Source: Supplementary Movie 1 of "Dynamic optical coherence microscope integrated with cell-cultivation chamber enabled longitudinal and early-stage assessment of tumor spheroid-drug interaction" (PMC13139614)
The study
The authors place a small cultivation chamber (37 °C, 5% CO2) under a dynamic optical coherence tomography (OCT) microscope and follow living human breast cancer (MCF-7) spheroids, untreated or given doxorubicin, tamoxifen or paclitaxel, without dyes.

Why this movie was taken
It shows a non-treated control spheroid, apparently the one paired with the doxorubicin series. Spheroids were grown for five days from 1000 cells, then moved to a flat-bottom well. Each frame is a cut-away 3D rendering, re-centred on the spheroid. Left panel: LIV, the size of OCT signal fluctuations over time. Right panel: OCDS, how fast the signal loses correlation with itself. Both are read as intracellular motion; green is high, red is low. The static well bottom can also appear, with low LIV. One volume every 4 h, printed clock 0 to 100 h (26 frames). Imaged field 1 × 1 mm; no scale bar.

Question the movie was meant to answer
Without drug, do the spheroid's size, shape and pattern of LIV and OCDS signal change over 100 h, and if so where and when?

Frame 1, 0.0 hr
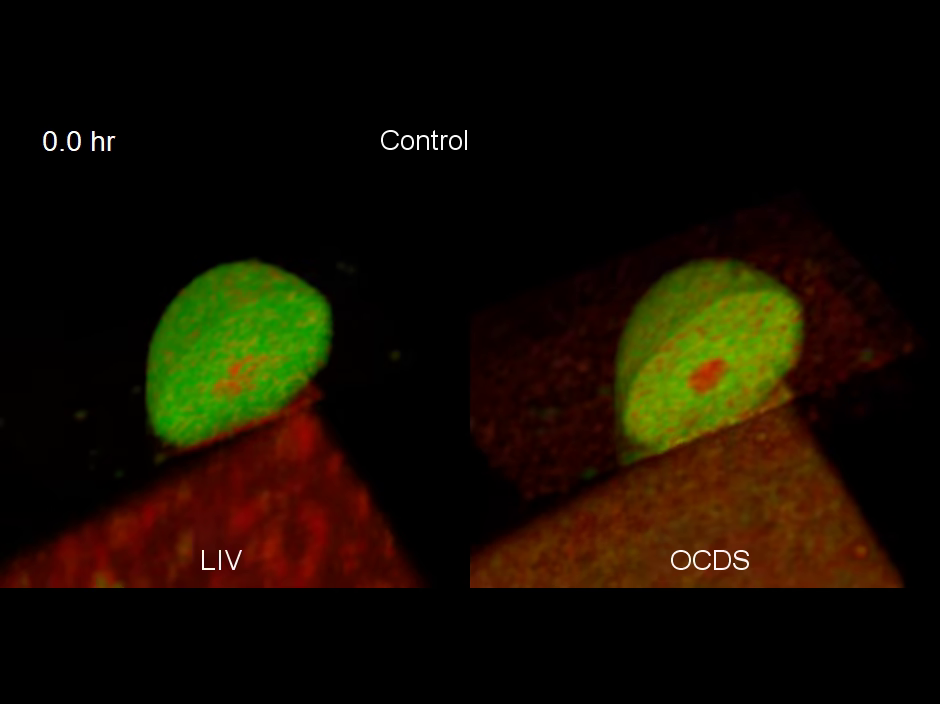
An MCF-7 spheroid is a ball of breast cancer epithelial cells held together largely by E-cadherin junctions. With no blood vessels, it feeds by diffusion: outer cells meet fresh oxygen and glucose, while inner cells receive what is left and sit among accumulating waste. In other spheroids this gradient produces a proliferating rim, a quiescent zone and, once the ball is large enough, a hypoxic or necrotic centre. ATP-driven movement of organelles, vesicles and cytoskeleton makes the scattered light fluctuate, so LIV and OCDS report intracellular activity without dyes, though not viability directly.

At the start, this spheroid is compact, smooth-edged and active almost throughout, with high LIV and OCDS across most of the cut face. Its cells have already formed a small quiet core: OCDS falls sharply in one compact central patch, and LIV falls in a more ragged cluster of similar extent. In earlier untreated MCF-7 spheroids such a core coincided with dead cells (PMC10858208), but cells short of oxygen could also slow. I call low OCDS slow motion, although when OCDS is taken at late delays, very fast motion can also read low (PMC10505213). Light loss with depth is an unlikely sole cause, because active tissue lies beneath the core. The untreated series now tests whether growth and diffusion limits alone enlarge that core or reshape the spheroid.

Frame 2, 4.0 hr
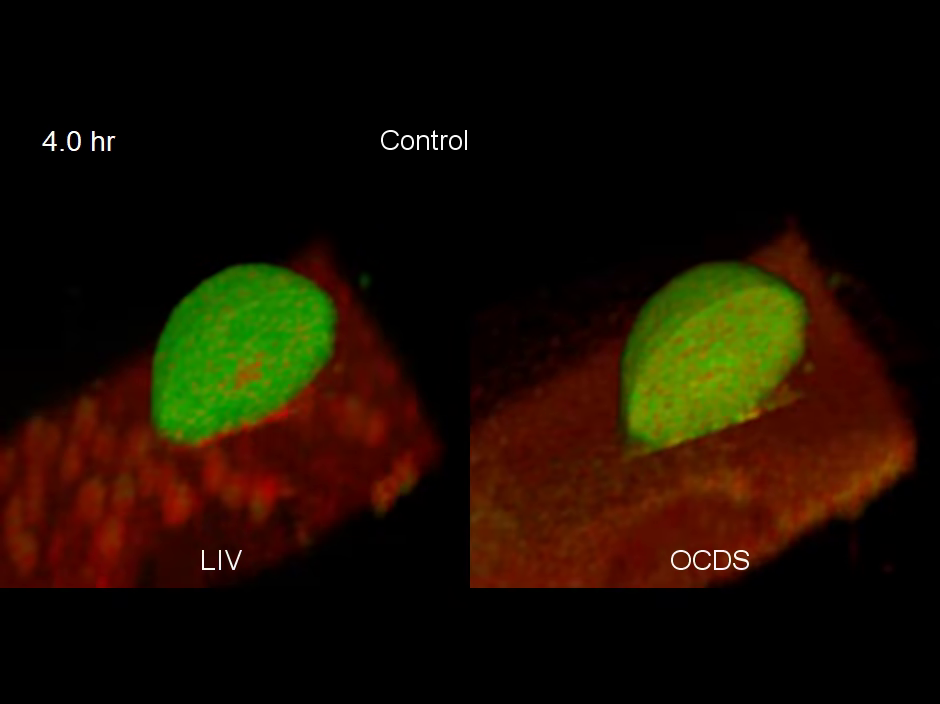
The deep cells no longer show a distinct slow-moving core: the compact central patch of low OCDS has broken up, leaving only fine low specks scattered over an otherwise active cut face. LIV still dips in a smaller cluster near the centre, so some difference between inner and outer cells persists. The spheroid keeps its size and smooth outline, so its cells have neither visibly expanded the mass nor loosened from it.

A cut that misses the core is an unlikely cause, because both measures come from the same section and the LIV core is still in it. The low-OCDS core also weakens over the same four hours in two doxorubicin-treated spheroids of this study, so the change is probably shared by the whole experiment rather than special to this spheroid. Inner cells may have recovered ATP-driven transport as oxygen, nutrients or temperature settled after transfer to the new well, though none of these is measured here. If so, the core held at least some reversibly slowed cells. A shift in the type of motion, or in the measurement, remains possible.

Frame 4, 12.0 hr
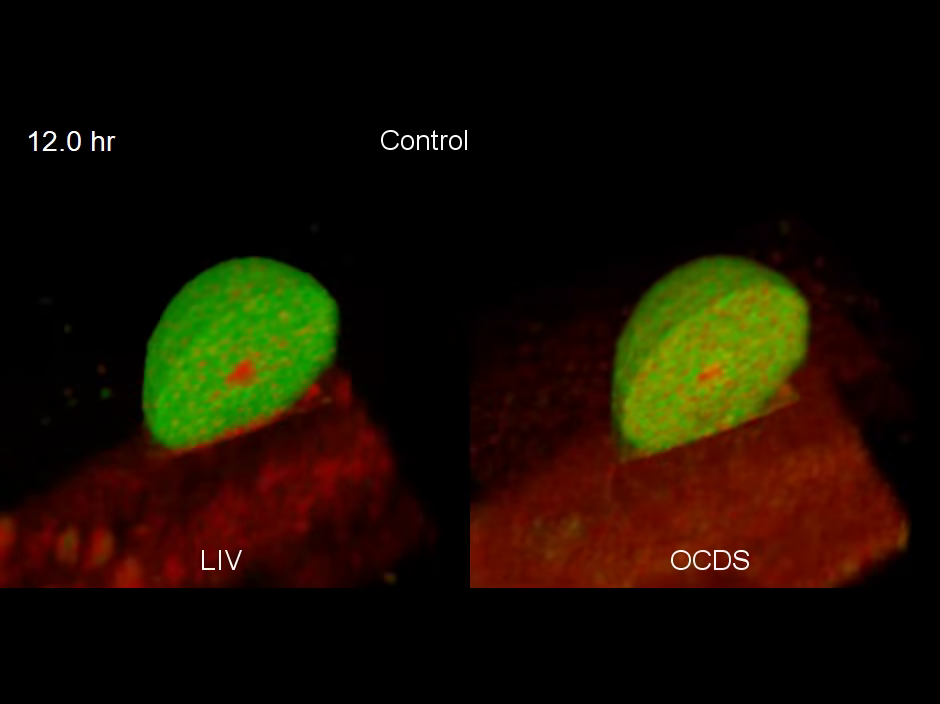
The deep cells have formed a distinct quiet core, low in both measures: by 12 h the faint central LIV cluster, still ragged at 8 h, has condensed into a compact patch, and low OCDS returns at the same central position, more weakly and over a much smaller area than at 0 h.

The LIV core stayed in the section throughout while OCDS faded and partly came back, so the cut did not simply lose and regain the core. The cells' speed of motion, or its measurement, has varied more than its amplitude. OCDS at the centre of a spheroid given 1 µM doxorubicin also recovers at this time point, which points to a shared cause such as oxygen, temperature or recording conditions, though none was measured. Inner cells that recovered after transfer may be slowing again as oxygen and nutrients run short at the greatest diffusion distance, but hypoxic quiescence and early death would look alike here. More low-LIV specks also appear across the surrounding tissue, perhaps patches of less active cells, though this could be measurement variation.

The spheroid is about 6% wider than at 0 h and still smooth, consistent with modest proliferation in a cohesive cell mass. The outer cells remain highly active.

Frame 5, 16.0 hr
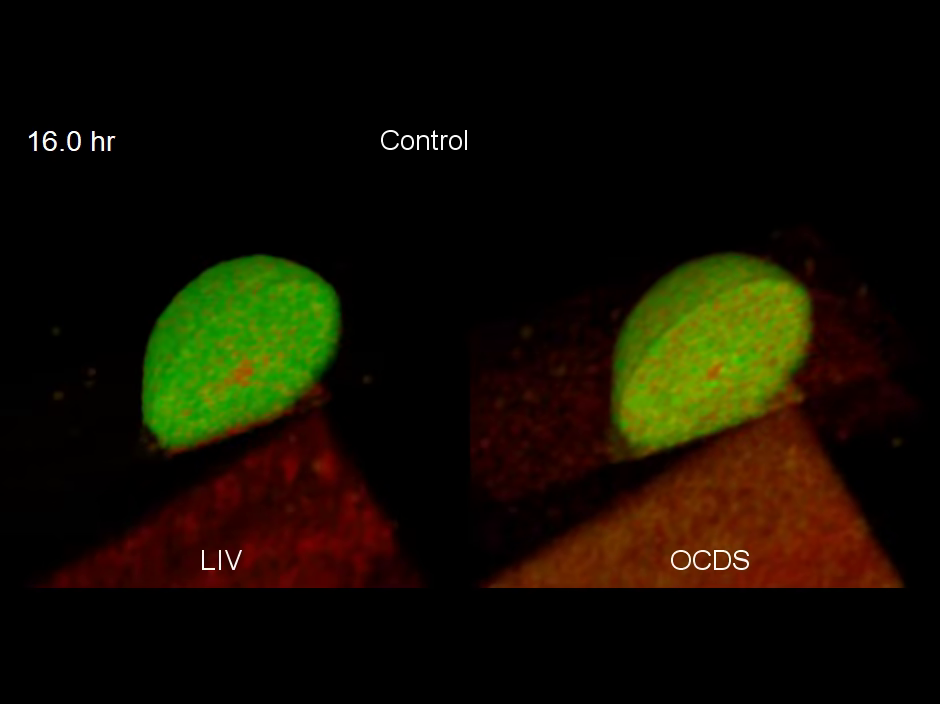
The deep cells keep a core of small fluctuations at the same central position, but their slow motion has almost disappeared again. In LIV the core has loosened from a compact patch into a ragged cluster mixed with more active spots, while low OCDS has shrunk to a faint mark about half as strong as at 12 h. My 12 h reading of a core condensing was therefore too strong: its place is stable, but its edge and contrast vary between time points.

A patchy border would fit cells near the limit of their oxygen or nutrient supply, some slowed and others still moving organelles and vesicles. A solid, spreading zone of dead tissue would probably look more uniform and enlarge steadily. The 1 µM doxorubicin spheroid loses its low OCDS over the same four hours, so part of the swing is probably common to the experiment and not a local event in this core.

The surrounding cells remain highly active, and the spheroid stays smooth and cohesive with at most a slight gain in size, so four more hours without drug bring no clear reorganisation.

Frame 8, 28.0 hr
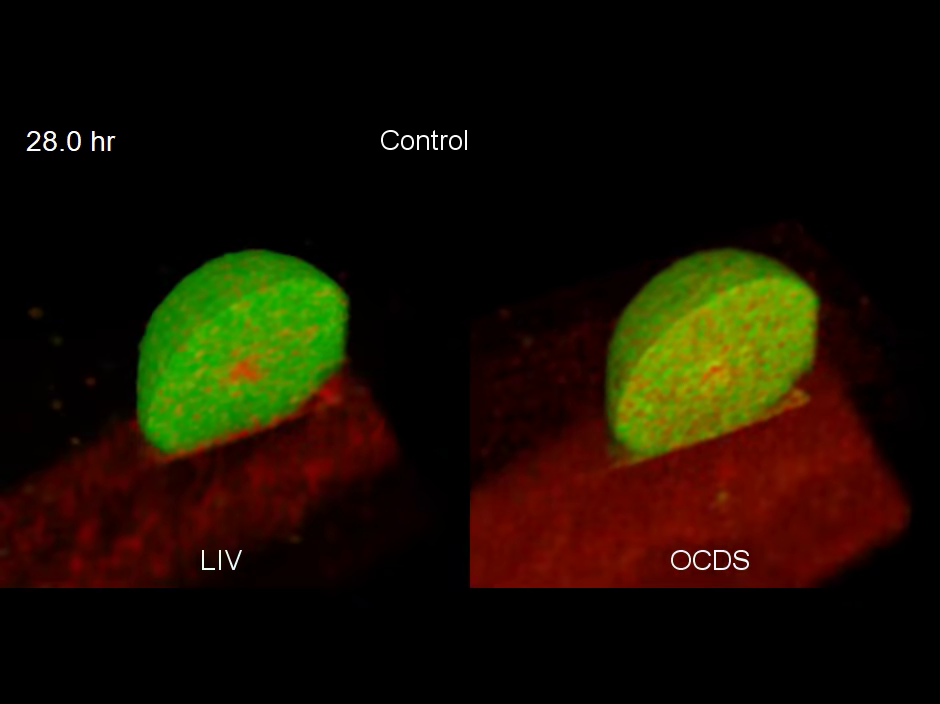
The cell mass is enlarging slowly while its interior stays mostly active. From 16 to 28 h the spheroid's width increases by small, successive steps, roughly 5-8% in total, and its upper surface stays smooth. Proliferation, probably concentrated among well-supplied outer cells, is the simplest explanation, although cell swelling or slight flattening could contribute. The newly straight side edge probably reflects the cut or field boundary rather than tissue remodelling, because the visible well bottom shifts too.

The deep cells keep their low-LIV core, which fades at 20 and 24 h and is compact again at 28 h, while low OCDS at the same site becomes more diffuse. This reverses the contrast at 0 h, so my suggestion that core motion slowed more than its amplitude shrank does not hold generally. A small region of reduced activity persists, but the core has not clearly expanded with the growing spheroid, and diffusion limitation remains the likely, unmeasured cause.

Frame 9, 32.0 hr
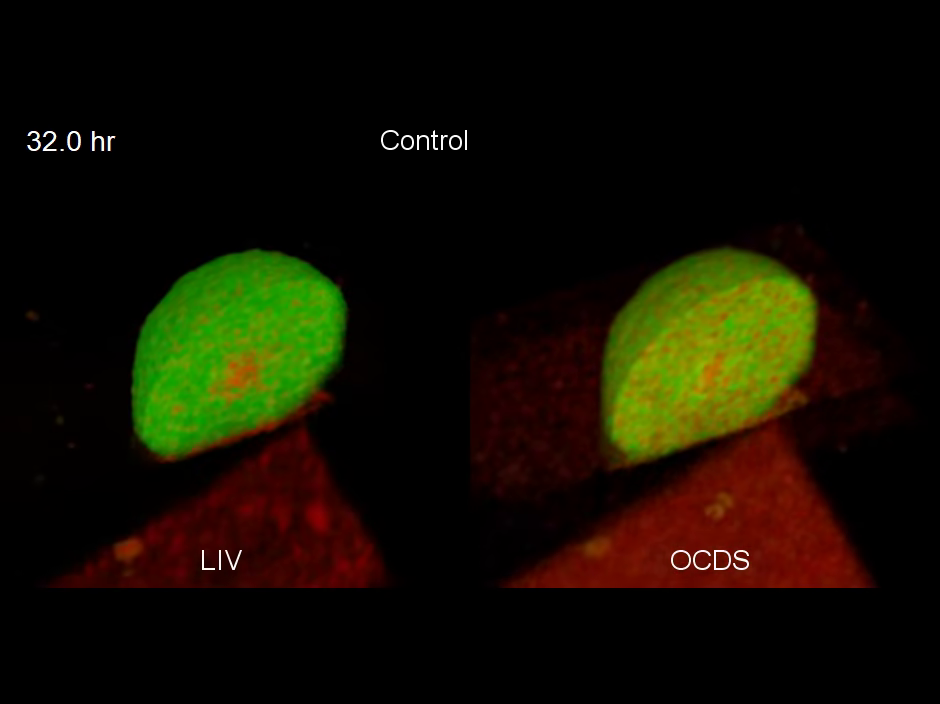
The deep cells keep their quiet core, and it now covers a wider area in LIV: the compact patch of 28 h has become a broader, ragged cluster, a third to a half larger in area and mixed with more active spots. Low OCDS coincides with it only as a small, weak mark, no stronger than at 28 h, so the size of the motion is clearly reduced there but its speed hardly is. More cells at the border may have fallen below the oxygen or nutrient supply needed for full transport activity as the mass thickens. However, this core has loosened and tightened before without lasting growth, so one broader frame does not establish expansion.

The surrounding cells stay highly active and cohesive, with no more than a marginal gain in width. The side that looked straight at 28 h is rounded again, which supports a cut or field-boundary effect there rather than remodelling. The large change beneath the spheroid is in how the static well bottom is rendered, not in the tissue.

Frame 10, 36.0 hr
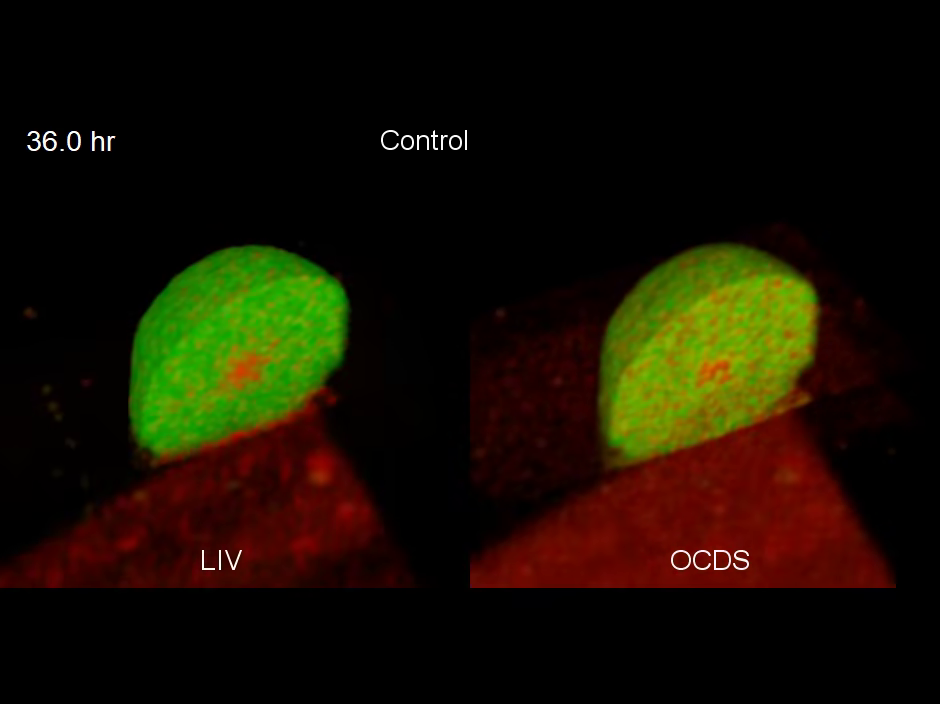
The deep cells keep their small quiet core, and its slow motion now stands out more clearly: low OCDS forms a compact central patch, larger than in the last frame, although still only about half the area it had at 0 h. The matching LIV cluster holds the wider extent it reached at 32 h, so that gain has lasted for a second time point and may mark real expansion of the zone with reduced motion. With both measures low at the same site, this looks like a real pocket of less active cells, probably at the limit of oxygen and nutrient supply, though quiescence and early death still cannot be told apart.

Around it, cells remain highly active right up to the core, so any supply limit is confined to the deepest tissue. The spheroid gains perhaps another 2% in width and stays smooth and cohesive, continuing the slow enlargement that fits modest proliferation. The small indentation beside the well bottom could be a local change in the tissue's edge, but a shifted cut would give the same appearance.

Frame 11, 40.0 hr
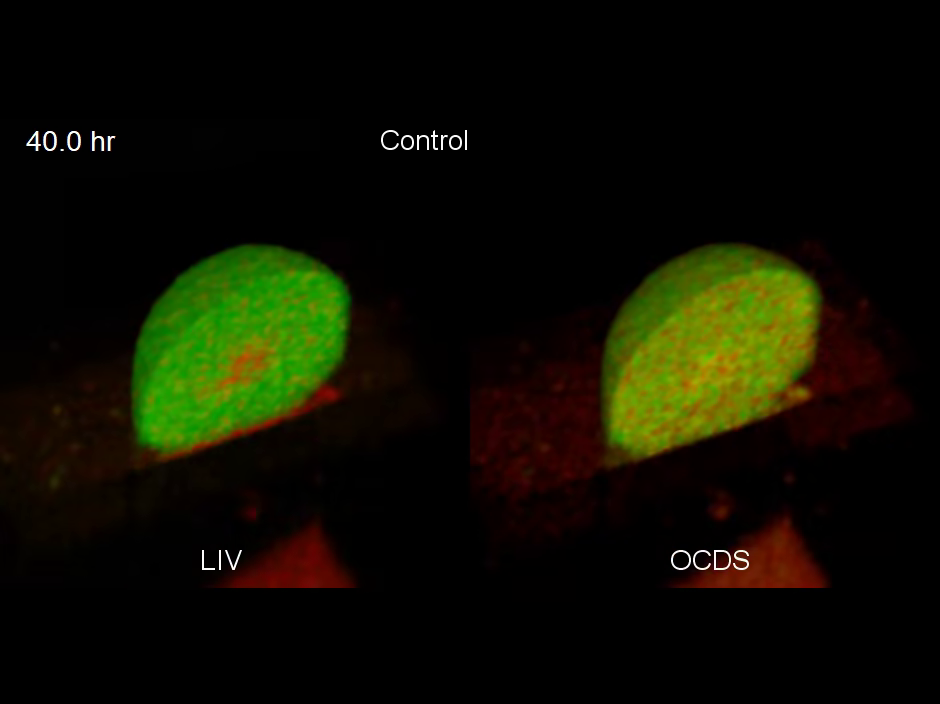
The deep cells keep a region of small fluctuations, but their motion no longer looks distinctly slow. The central LIV cluster persists, as large as before and drawn out along the cut, while the compact low-OCDS patch of 36 h has broken into scattered specks little different from those elsewhere. A shifted cut is a poor explanation, because both measures come from the same section and the LIV core is still in it. Fewer organelles and vesicles may be moving there, with those still moving changing position at near-normal speed; a change in recording conditions or measurement noise could also separate the two measures. The OCDS contrast was modest even at 36 h, so the fixed pocket of slow cells I suggested rests mainly on LIV, and a solid, spreading dead core remains unsupported.

The surrounding cells stay highly active and cohesive, with no clear gain in size over these four hours. The indentation near the well bottom has largely smoothed out, so it was probably not lasting damage or cell loss.

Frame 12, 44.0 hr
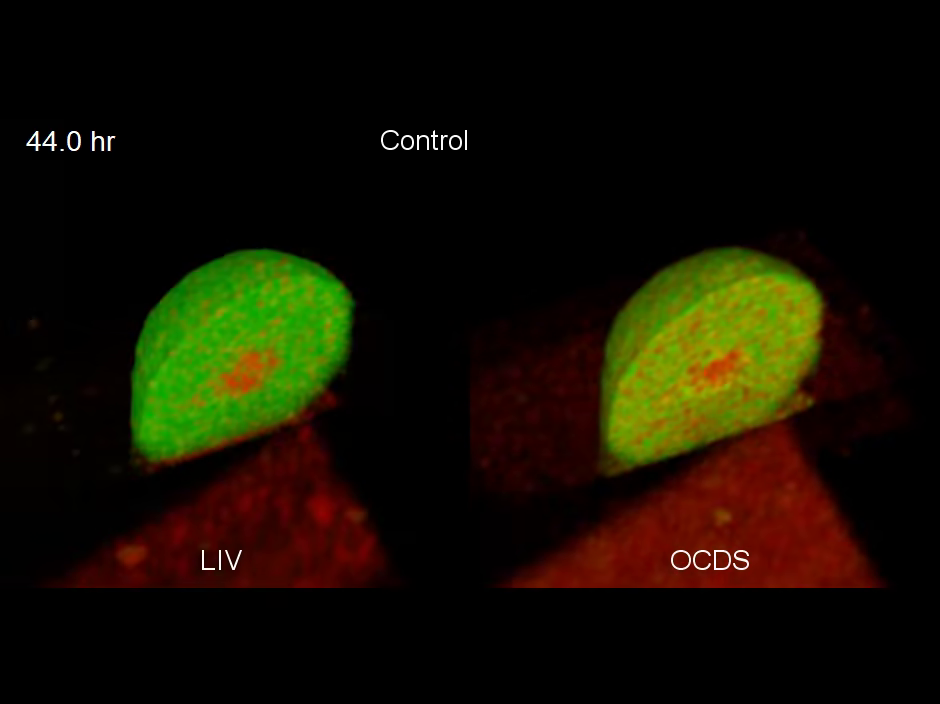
The deep cells again form a distinct quiet core, now low in both measures. The ragged LIV cluster of 40 h has drawn into a more solid patch, and OCDS shows a compact, strongly reduced patch at the same central site, where there were only scattered specks four hours ago. The agreement makes a real pocket of slowed cells more likely. Because the LIV core never left the section, the return of low OCDS is probably a real swing in inner-cell motion, for example with changing oxygen supply, or a change in recording conditions, rather than uneven sampling.

The slow patch is now more than twice the area it had at 36 h and slightly larger than at 0 h, so more deep cells have slowed, although one time point after a dropout cannot show that this will last. Fast motion continues right up to its edge, and quiescence and early death still look alike.

The outer cells stay active and cohesive, and the spheroid widens by no more than 2-3%. The larger sheet below is the static well bottom, not new tissue.

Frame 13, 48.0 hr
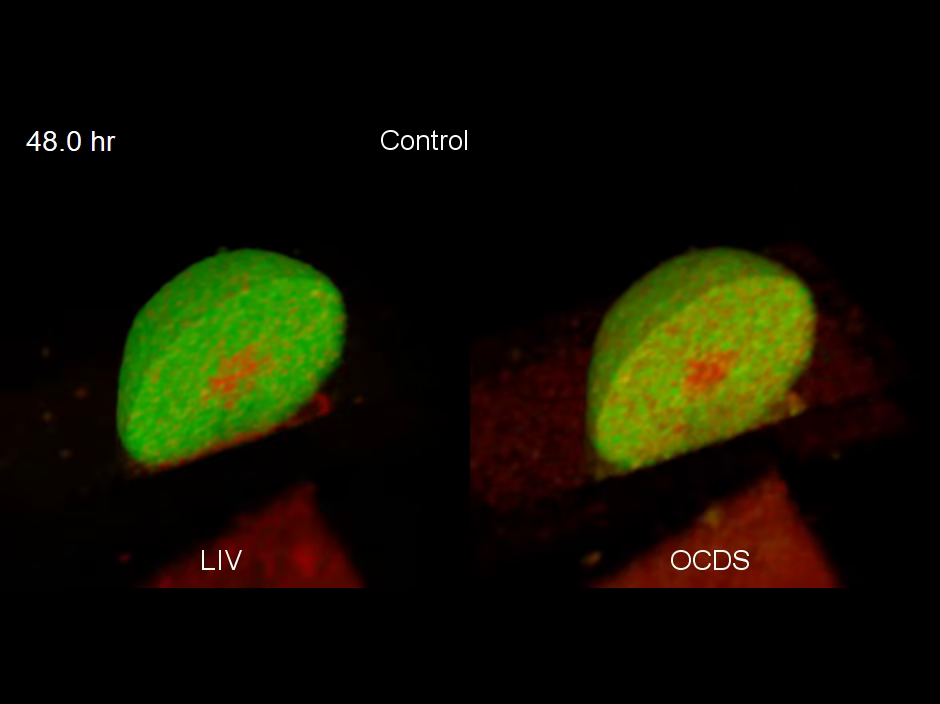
The deep cells keep their quiet core for a second time point running, low in both measures at the same central site, and the slow zone has widened. The OCDS patch has filled in from a narrow streak to a blunter shape: its length hardly changes, but it is about a third broader and some 40% larger in area. More cells along the flanks of the core have probably slowed. The matching LIV cluster is looser and mixed with more active spots, so the size of the fluctuations varies from place to place, as expected if stalled and still-active cells lie side by side near their oxygen or nutrient limit. This persistence favours a real pocket over noise, though a gain seen in one step still has to last.

The surrounding cells stay highly active, and the smooth, cohesive mass is perhaps 2-3% wider, in line with slow proliferation, although part of that gain may come from the fuller side edge included in this cut. A small tag of low LIV but moderate OCDS lies at the base, where the mass overhangs the well bottom. It has been there since 0 h and stands out more clearly now, so it is probably debris, loosely attached cells or signal from the well bottom; nothing shows new shedding.

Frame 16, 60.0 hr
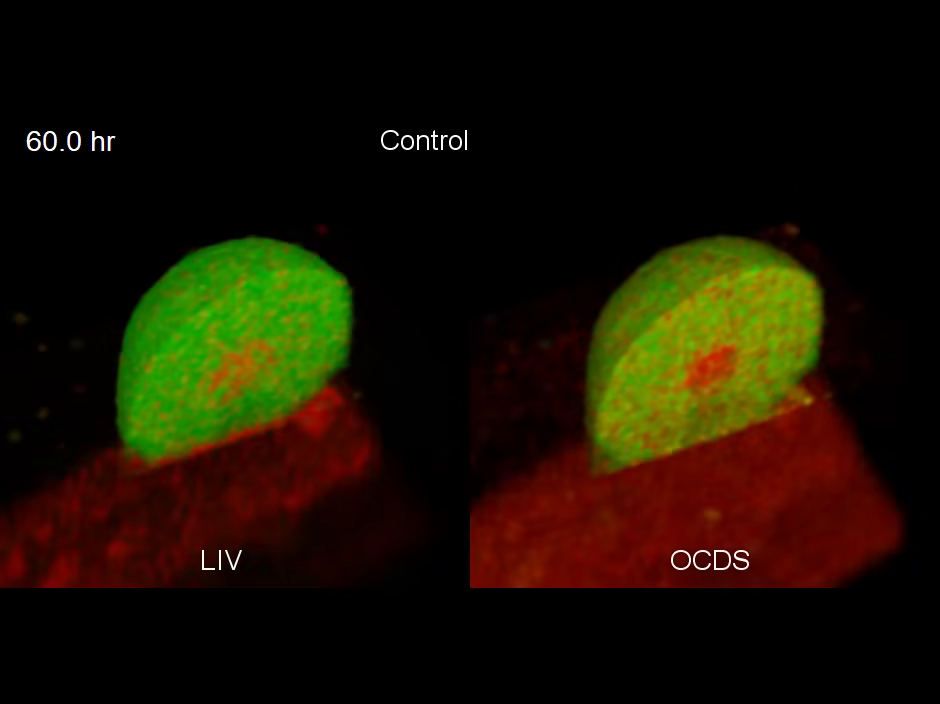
The deep cells now hold a stable slow-moving core that is expanding: low OCDS marks the same central site at every time point from 44 to 60 h, without the dropouts seen at 4 and 40 h. Since 48 h this patch has become more solid and has gained about half again in area, growing in length and breadth at 52 and 56 h and then holding. Slowing has therefore spread to more cells at its edge as well as becoming more uniform within it. LIV there stays ragged and is fainter at 60 h, so OCDS now separates the core better than amplitude does. Residual slow movement in starved or dying cells could explain this. In one earlier MCF-7 spheroid, however, a low-OCDS core contained very fast fluctuations attributed to necrosis (PMC10505213), so even the sense of the speed change is uncertain here.

The active tissue beneath the core argues against simple light loss with depth. The outer cells stay active as the cohesive mass gains about 3% in width and somewhat more in height, probably through continued proliferation. The small tag at the base remains in place, with no sign of shedding.

